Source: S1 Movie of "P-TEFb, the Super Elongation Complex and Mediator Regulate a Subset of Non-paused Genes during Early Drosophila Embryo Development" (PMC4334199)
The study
The authors use short hairpin microRNAs expressed in the female germline to deplete the maternal supply of P-TEFb (a kinase made of Cdk9 and Cyclin T) and related transcription factors from Drosophila embryos, and examine what this does to embryo development and gene expression.

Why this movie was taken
It is the control for a matching movie of a Cdk9-depleted embryo. The embryo comes from a mother carrying the TubGal4 driver and histone H2Av fused to RFP, with no hairpin; the authors call it wild-type. The single grey channel is H2Av-RFP, which labels nuclei. Embryos were collected for 30-60 min, dechorionated, mounted in halocarbon oil and filmed by widefield microscopy (20x/0.75 NA), one image every 2 min. Contrast and brightness were adjusted. One panel; no clock or scale bar is visible in the two frames seen. The file has 193 frames but only about 80 distinct ones, so file frames should not be counted as 2 min each. The orientation of the embryo is not stated for this movie.

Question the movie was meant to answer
Where are the nuclei in a control embryo, and how do their positions and the shape of the embryo change over time?

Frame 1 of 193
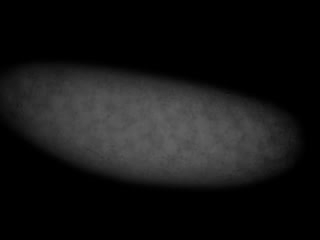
The embryo is most likely still a preblastoderm syncytium, with its nuclei sharing one yolky cytoplasm deep below the surface. H2Av-RFP, a histone variant loaded by the mother, gives only a diffuse, cloudy glow throughout the egg, and no discrete nuclei are resolved at the cortex or poles. That fits the early collection, because few nuclei exist then and most of the histone pool is not yet in chromatin; in other work, early embryos store much of their H2Av on lipid droplets. The faint patches could be deep nuclei blurred by widefield optics, or unevenly distributed yolk and cytoplasm, and this frame cannot separate them.

In wild-type Drosophila, these nuclei divide rapidly and in near synchrony on maternal supplies, spread along the egg, and reach the cortex around cycle 10. After cycle 13, membranes enclose them as cells, major zygotic transcription begins, and gastrulation follows. P-TEFb normally phosphorylates RNA polymerase II and pausing factors to release productive elongation, so the Cdk9-depleted counterpart tests which of these steps need it. This control, with maternal P-TEFb intact, sets the normal course of nuclear position and embryo shape. The embryo is still a smooth ellipsoid, without furrows or folds.

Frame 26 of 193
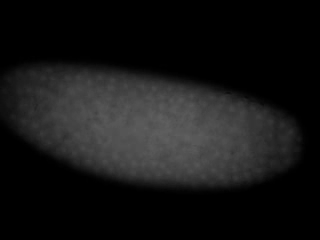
The nuclei have now reached the cortex, turning the egg into a syncytial blastoderm. H2Av-RFP marks many small, regularly spaced spots beneath the surface, clearest along both flanks and near the visible pole. Over mid-embryo they are lost in the glow from deeper cytoplasm, so their absence there is probably optical. Faint, very compact points appeared first, became hard to see, then gave way to these broader spots. That could reflect condensed mitotic chromatin followed by interphase nuclei refilling with histone, but focus could contribute.

The wide spacing suggests roughly cycle 10 or 11. In other work, microtubules from the nuclei's centrosomes drive this outward migration and keep neighbours apart, while nuclear import draws on the maternal H2Av pool. The early coarse patches broke up as the spots emerged, but whether they were deep nuclear islands or yolk domains remains open. The embryo keeps its smooth outline, with no sign of furrows or folds.

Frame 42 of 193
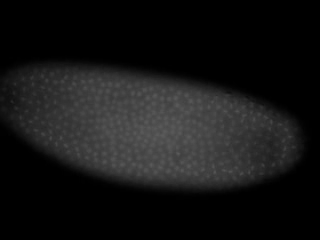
The nuclei have completed one synchronous division and entered the next, sweeping from both poles toward mid-embryo. H2Av-RFP first condenses into bright points and short bars near the poles, then along the mid-flanks, as expected for metaphase or anaphase chromosomes. Small, more closely packed daughter nuclei follow, then swell into round interphase nuclei. About 8 min after those daughters appeared, both ends again hold bright bars while the middle is still in interphase. This repeat favours mitosis over focus as the cause of the earlier point-to-spot change.

This is probably cycle 12: at the mid-embryo spacing seen here, roughly 1,200-1,600 nuclei would cover a typical egg surface. In other work, waves of Cdk1 activity spreading through the shared cytoplasm coordinate these divisions, which run mainly on maternal supplies. Mid-embryo nuclei are now resolved, probably through histone import and higher density, though focus may help. A few compact spots stayed bright among interphase nuclei; they may be delayed or abnormal nuclei. The outline remains smooth, so division has changed nuclear spacing without reshaping the embryo.

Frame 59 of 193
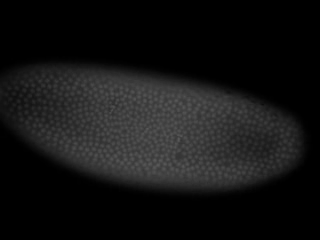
The nuclei have finished the division that began at the poles and are back in interphase across the visible cortex, in a clearly denser lattice. Condensed H2Av-RFP bars spread inward along the flanks and reached mid-embryo about 4 min after the poles, which by then held small daughter nuclei. Those daughters were briefly faint, and mid-embryo was almost unresolved. They then swelled more slowly into round nuclei, probably by importing maternal histone and replicating DNA, though focus may exaggerate the loss. At this spacing nearly 3,000 nuclei would cover a typical egg, so this is probably cycle 13, the last syncytial interphase.

A small nucleus-free gap now sits where unusually bright, compact nuclei stood before the division. This supports the earlier suspicion of abnormal nuclei, probably removed by nuclear fallout. A second bright, irregular clump appeared on the dorsal-side flank just after the division and faded beside small gaps, probably another failed pair. In other work on damaged nuclei, Chk2 activation inactivates centrosomes and the nuclei drop into the yolk (PMC3566930); sinking itself is not visible here. The outline remains smooth, without furrows.

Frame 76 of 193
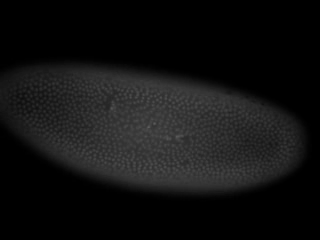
The nuclei have passed through another division, again timed from the poles, and have entered a much denser interphase. H2Av-RFP first condensed into bars at both ends, and one pole already held small daughters while mid-embryo nuclei were still round. Mid-embryo nuclei then condensed and divided last, so their daughters remain small and poorly resolved. This mitotic wave took about 8 min to cross from the poles to the middle, roughly twice as long as the previous one. In other work, these waves slow with each cycle (PMC3813724), and Chk1 delays Cdk1 activation in the last syncytial cycles.

This is probably the last syncytial division and the start of cycle 14, so a long interphase with cellularization and major zygotic transcription should follow.

The earlier gap has narrowed, while new gaps lie beside bright, irregular clumps in mid-embryo. One clump formed where an abnormal clump had already appeared after the previous division, and the other where a faint streak lay during interphase. Because these signals come and go in step with division, they are more likely lagging or unseparated chromatin, from failed divisions or falling nuclei, than marks on the egg surface. The outline remains unfurrowed.

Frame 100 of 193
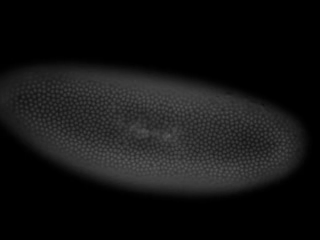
The nuclei have settled into a sustained interphase, fitting early cycle 14, the stage when wild-type embryos normally pause to cellularize. After the last division the nuclei were small and unevenly spaced; they now form a regular, close-packed lattice with the earlier gaps largely filled. H2Av-RFP also stands out better against the cytoplasm, probably through continued import of maternal histone. Cell membranes are unlabelled, so cellularization itself cannot be judged.

A mid-embryo patch behaves differently. Short bright H2Av bars appeared among interphase neighbours only about 6-8 min after these nuclei had divided, merged into larger irregular clumps, then blurred into a diffuse glow where the lattice is now poorly resolved. That is too soon for another normal cycle, so these are probably daughters that condensed prematurely or failed to separate, and they are dropping toward the yolk. The blurring suggests sinking, but widefield imaging cannot prove depth. The authors report that such central nuclear fallout is often seen in control embryos and may come from the H2Av-RFP transgene itself. The embryo's outline is still unfurrowed.

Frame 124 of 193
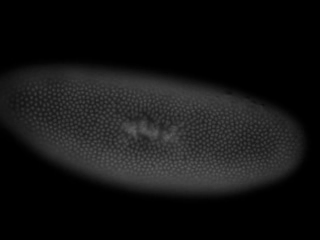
The embryo remains in one long interphase, as expected for cycle 14: no H2Av-RFP bars or new daughters appear outside the abnormal patch, and the lattice keeps its density. After the quick earlier cycles, this sustained pause strengthens the cycle 14 assignment. In wild-type embryos, Cdc25 loss holds this pause while membranes grow down between nuclei and zygotic transcription rises; neither is labelled here.

The mid-embryo patch has gradually expanded and brightened into irregular, blurred masses, with darker gaps along its edge. Nuclei just outside it have changed from round to short rods, many pointing toward it. Probably fallen nuclei have left a cortical gap that exposes bright chromatin and yolky cytoplasm below, while the surrounding cortex is stretched or tilts inward. Tilt would show lengthening cycle 14 nuclei partly from the side. Continued brightening suggests more than passive sinking, perhaps histone import or upward bulging. The irregular patch is not a clear gastrulation furrow, and the outline stays smooth.

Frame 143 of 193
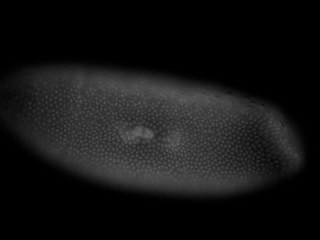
The embryo has begun to change shape, about 55 min into the long interphase, and gastrulation is probably starting. First, nuclei near one pole came to look like short rods and the cortex there darkened gradually; then, within about 4 min, the rounded pole flattened into an oblique face with a bright rim. Because the other end kept its contour, simple drift is unlikely. A faint transverse line about a third of the way from the opposite end could be an early cephalic furrow. If so, the flattened pole is posterior, and its plate is tilting dorsally ahead of midgut invagination. In other work, Fog signalling through Rho and myosin II constricts these cells apically, and the plate carries the pole cells; neither process is resolved here.

Flank nuclei, still until now, start shifting together toward the opposite, presumably ventral, side at about 2-3 µm/min. In other work, lateral cells move ventrally as a cohort while the ventral furrow takes in the mesoderm (PMC4846315), so a furrow is probably forming out of view, although slight rolling would look similar.

The lattice shows no new division, so cells are moving without multiplying. The mid-embryo patch condensed into two rounder masses as surrounding nuclei closed in, suggesting that the gap is shrinking. This abnormality has not blocked shape change.

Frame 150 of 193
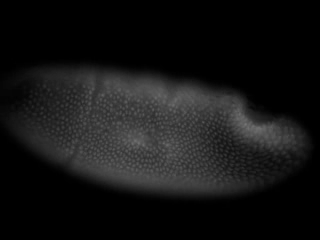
Gastrulation is now clearly under way, and the posterior plate has gone from a flat, oblique face to a deep cup on the side that can now be called dorsal. The cup deepened fastest at the end, its wall lined with elongated nuclei seen from the side. This is probably the posterior midgut primordium invaginating. Tissue now rounds the pole behind it, and rod-shaped nuclei lie in curved rows leading there, consistent with early germband extension. In other work, polarized myosin drives neighbour exchange in the germband while the invaginating midgut pulls on it; single exchanges are not resolved here.

The faint transverse line has become a dark cleft flanked by aligned nuclei, confirming the cephalic furrow and an anterior end opposite the cup. Head nuclei move backward and trunk nuclei slightly forward, together closing on the cleft at about 3 µm/min, so both sides are feeding it. Flank nuclei keep shifting ventrally, as expected if mesoderm is still internalizing out of view. Two dorsal indentations in the trunk are probably the anterior and posterior transverse folds. In other work, zygotic Fog, Eve and Buttonhead direct the main movements, so normal folding implies successful zygotic expression.

The mid-embryo masses faded to a small glow as the surrounding lattice closed in, supporting gap closure.

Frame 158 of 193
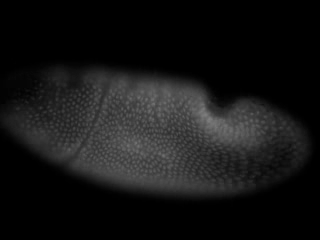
The germband is now extending quickly, carrying the posterior midgut cup forward along the dorsal side. The cup's front lip advances by about 12% of egg length in 6 min, close to 10 µm/min in a half-millimetre egg, and the tissue behind it swells into a rounded lobe. Nuclei on the lobe change from rods to rounder, more widely spaced spots, probably because tissue that was tilted away is now seen face-on. Curved rows of nuclei still lead around the posterior pole, as expected if flank and ventral cells are feeding the movement. Mid-flank nuclei still shift ventrally, which fits the convergence that accompanies extension. No general wave of division accompanies it, so rearrangement rather than proliferation probably drives it.

The cephalic furrow has become a continuous groove across the visible flank, and its dorsal end has shifted backward. A second dorsal indentation has opened in the head. The two trunk indentations, which had notched the dorsal side and were lined by crowded nuclei, now flatten, as transient transverse folds would. In other work, cells spanning those folds go on to form the amnioserosa (PMC11234378). Near the anterior pole, a few bright compact nuclei could be an early mitotic domain, but optics could also explain them.

The mid-embryo glow is almost covered by the lattice.

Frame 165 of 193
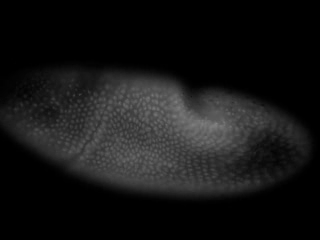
The germband is still extending steadily, carrying the posterior midgut opening forward by a further 9% of egg length in 6 min. The lobe behind it lengthens and flattens along the dorsal side, while the cup narrows to an oblique cleft and its floor fills with hazy signal. That probably reflects deep, out-of-focus tissue as the primordium internalizes; pole cells are not resolved.

The cephalic furrow has lost its sharp upper portion and persists mainly as a narrow ventrolateral slit, probably because its lips are closing over cells already folded inside. Dorsal nuclei between furrow and opening now look larger and farther apart, each with about 1.6 times the area of a flank nucleus's share of the sheet. This is where the amnioserosa should lie, so these cells are probably beginning to flatten into that tissue. In other work, amnioserosa cells flatten and elongate by their own microtubules, even when the germband fails to extend (PMC11234378), so pushing by the germband need not be the cause.

Small, bright H2Av-RFP points have multiplied in the head and appeared on the lobe, strengthening the case for local cycle 14 mitoses. In other work, zygotic String (Cdc25) triggers these patterned divisions; no clear anaphase pairs confirm them here. Most of the trunk remains in interphase, so rearrangement is still the better explanation for extension.

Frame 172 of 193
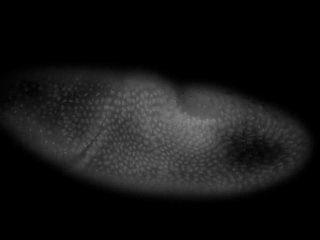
Germband extension continues, but more slowly: the front of the posterior midgut opening advances by about 5% of egg length in 6 min, roughly half its previous rate. In other work, a rapid phase gives way to a slower one. The opening's floor becomes smoother, with few resolved nuclei, and its ventral lip sharpens into a scalloped edge, suggesting the primordium has moved deeper. Below this lip, curved stripes give way to distinct, rounder nuclei, probably as side-on columnar cells turn to face the surface.

Tissue is streaming around the posterior pole. Ventral nuclei run backward at about 7 µm/min while nuclei on the dorsal lobe run forward at about the same speed, and elongated nuclei ring a compact dim area on the flank between these opposing streams. The dimness may mark a depression or simply less out-of-focus light. Dorsal tissue ahead of the opening, probably amnioserosa with neighbouring dorsal ectoderm, bulges slightly, through its own flattening, pressure from the germband, or both.

The cephalic furrow remains a narrow ventrolateral slit. Bright compact H2Av-RFP points have faded from the dorsal head and lobe, while a few appear in the ventrolateral head. This turnover fits brief local mitoses, but daughter pairs remain unresolved.

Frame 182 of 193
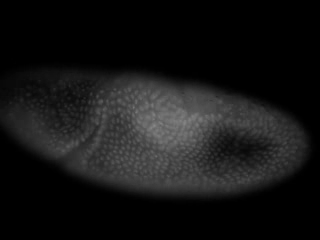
The posterior midgut opening stops advancing along the dorsal side, yet tissue still streams around the posterior pole. The opening's steep front wall softens and the dorsal notch flattens while its front stays near mid-egg, and the primordium is probably now largely internal and the opening narrowing, although some rolling could also hide the wall. Ventral nuclei still move backward at about 5 µm/min, while the dorsal lobe slows to about 2 µm/min, so extension is continuing in the flank after the opening stalls.

Ahead of the opening, dorsolateral cells form a brighter dome that creeps ventrally, and their large, elongated nuclei turn into a fan-like swirl. These are probably amnioserosa cells with some dorsal ectoderm. In other work, amnioserosa spreads down each side as the germband converges and its cells rotate and elongate autonomously (PMC11234378), so compression by the germband is only part of the likely cause. The dim posterior-flank area spreads forward although nuclei within it move backward. It is therefore a zone that tissue passes through, and the radial order around it probably reflects turning flow more than a fixed depression.

The cephalic furrow gapes into a broad curved groove that notches the ventral outline. Head nuclei drift forward and trunk nuclei backward, so its lips are separating at about 3 µm/min, perhaps as early unfolding. A few compact H2Av-RFP points behind the opening appear and fade, again suggesting local mitoses.

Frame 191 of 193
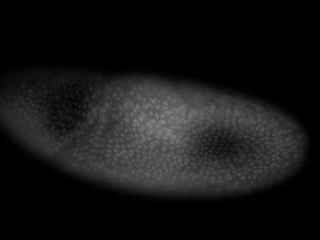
The embryo is smoothing out its folds while the flank keeps flowing backward, with the cephalic furrow and posterior midgut opening both losing definition. The furrow's wide groove shrinks to a faint crease and its ventral notch shallows as head and trunk nuclei continue to move apart, which supports unfolding; in other work this furrow is transient and unfolds without leaving a trace (PMC12527948). The midgut opening's scalloped lip and smooth floor give way to a nucleated sheet, with only a nucleus-poor strip along the dorsal margin. The opening has probably closed or narrowed over the internalized primordium, though a slight roll could hide it.

The dim posterior-flank area barely moves while nuclei cross it backward at about 3 µm/min, and its floor resolves into a regular lattice of small, round nuclei. It is therefore a continuous epithelium, probably dim because little fluorescent tissue lies beneath it.

The fan-like swirl ahead of the opening loosens into larger-looking, more separate nuclei, as expected if probable amnioserosa cells go on flattening. Compact bright H2Av-RFP points appear there and behind the furrow and could be patterned cycle 14 mitoses, though daughter pairs remain unresolved. In other work the amnioserosa elongates without dividing (PMC11234378), so any dividing cells in the swirl are more likely dorsal ectoderm.

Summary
Nuclei in this embryo first multiply in a shared cytoplasm, then stop dividing together and take part in folding an epithelium. The file repeats 80 distinct images evenly, so at 2 min each it spans about 158 min, and times below are minutes from the first image.

At the start, H2Av-RFP was diffuse and no nuclei were resolved. By 20 min (frame 26) nuclei occupied the cortex, then divided in pole-first waves, densening the lattice. The last two syncytial divisions fell near 34-40 and 52-62 min, probably ending cycles 12 and 13. The nuclei then held an interphase of about 55 min, probably cycle 14, while a mid-embryo patch lost its regular lattice and formed bright masses. In other work, membranes enclose the nuclei and major zygotic transcription starts in this pause; neither is labelled here.

Gastrulation began near 114-118 min (frame 143) with posterior flattening and a ventral shift of flank nuclei. By 124 min (frame 150) the cephalic furrow and posterior midgut cup were clear. The germband carried the midgut opening forward by about 12, 9 and 5% of egg length in successive 6-min steps, and its front then stalled near mid-egg from about 142 min (frame 172). Flank tissue still streamed around the posterior pole. By 158 min furrow and opening had faded, leaving a mostly smooth outline.

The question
In this control, nuclei go from unresolved, presumably deep, to an evenly spaced cortical layer (frames 26-59), then a close-packed lattice with a local abnormal patch (frames 100-143). The embryo stays a smooth ellipsoid until about 114-118 min, then folds at the cephalic furrow, posterior midgut and, briefly, the dorsal trunk, and extends its germband (frames 150-191). Later nuclei move with their tissue: ventral ones backward, dorsal posterior ones forward.

The movie answers the question clearly for visible surface nuclei and overall shape, but partly for the interior and far side. Widefield blur hides early nuclei and internalized cells, and the ventral furrow is out of view, suggested only by the ventral shift. Slight rolling cannot be excluded. The role of P-TEFb needs the Cdk9-depleted counterpart, whose posterior end loses cells where this control forms a cup.

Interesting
1. The embryo tolerated a mid-embryo defect: nuclei that condensed soon after dividing became bright masses, neighbours closed in, and gastrulation proceeded. Nuclear fallout followed by gap closure is likely, though sinking was not seen (moderate confidence). The authors report central fallout often in controls and suspect the H2Av-RFP transgene. In the Cdk9-depleted movie a central gap opens before the last syncytial division and remains open into gastrulation. Light-sheet imaging with a membrane marker and a different nuclear label would test both fallout and the transgene's part; a Chk2 mutant would test damage control.

2. Dorsolateral nuclei, probably amnioserosa with some dorsal ectoderm, spread down the flank in a swirling dome while the cephalic furrow gaped and then faded (frames 172-191; moderate confidence). Head and trunk first converged on the furrow at about 3 µm/min and later separated at a similar rate. Other work shows by laser cuts and *eve* and *buttonhead* mutants that this furrow absorbs compression from mitotic domains and the germband (PMC12527948). Separation here suggests it later returns that tissue. Tracking membranes across the furrow with an amnioserosa marker would test this.

3. Syncytial divisions repeatedly began at both poles and reached mid-embryo last (high confidence), taking about 4 min in the second-last wave and 8 min in the last. In other work, mid-embryo nuclei have slightly longer cycles (PMC3616919) and waves slow with each cycle (PMC3813724). A Cdk1 activity sensor, local temperature shifts and Chk1 mutants would help separate biochemical from mechanical causes.

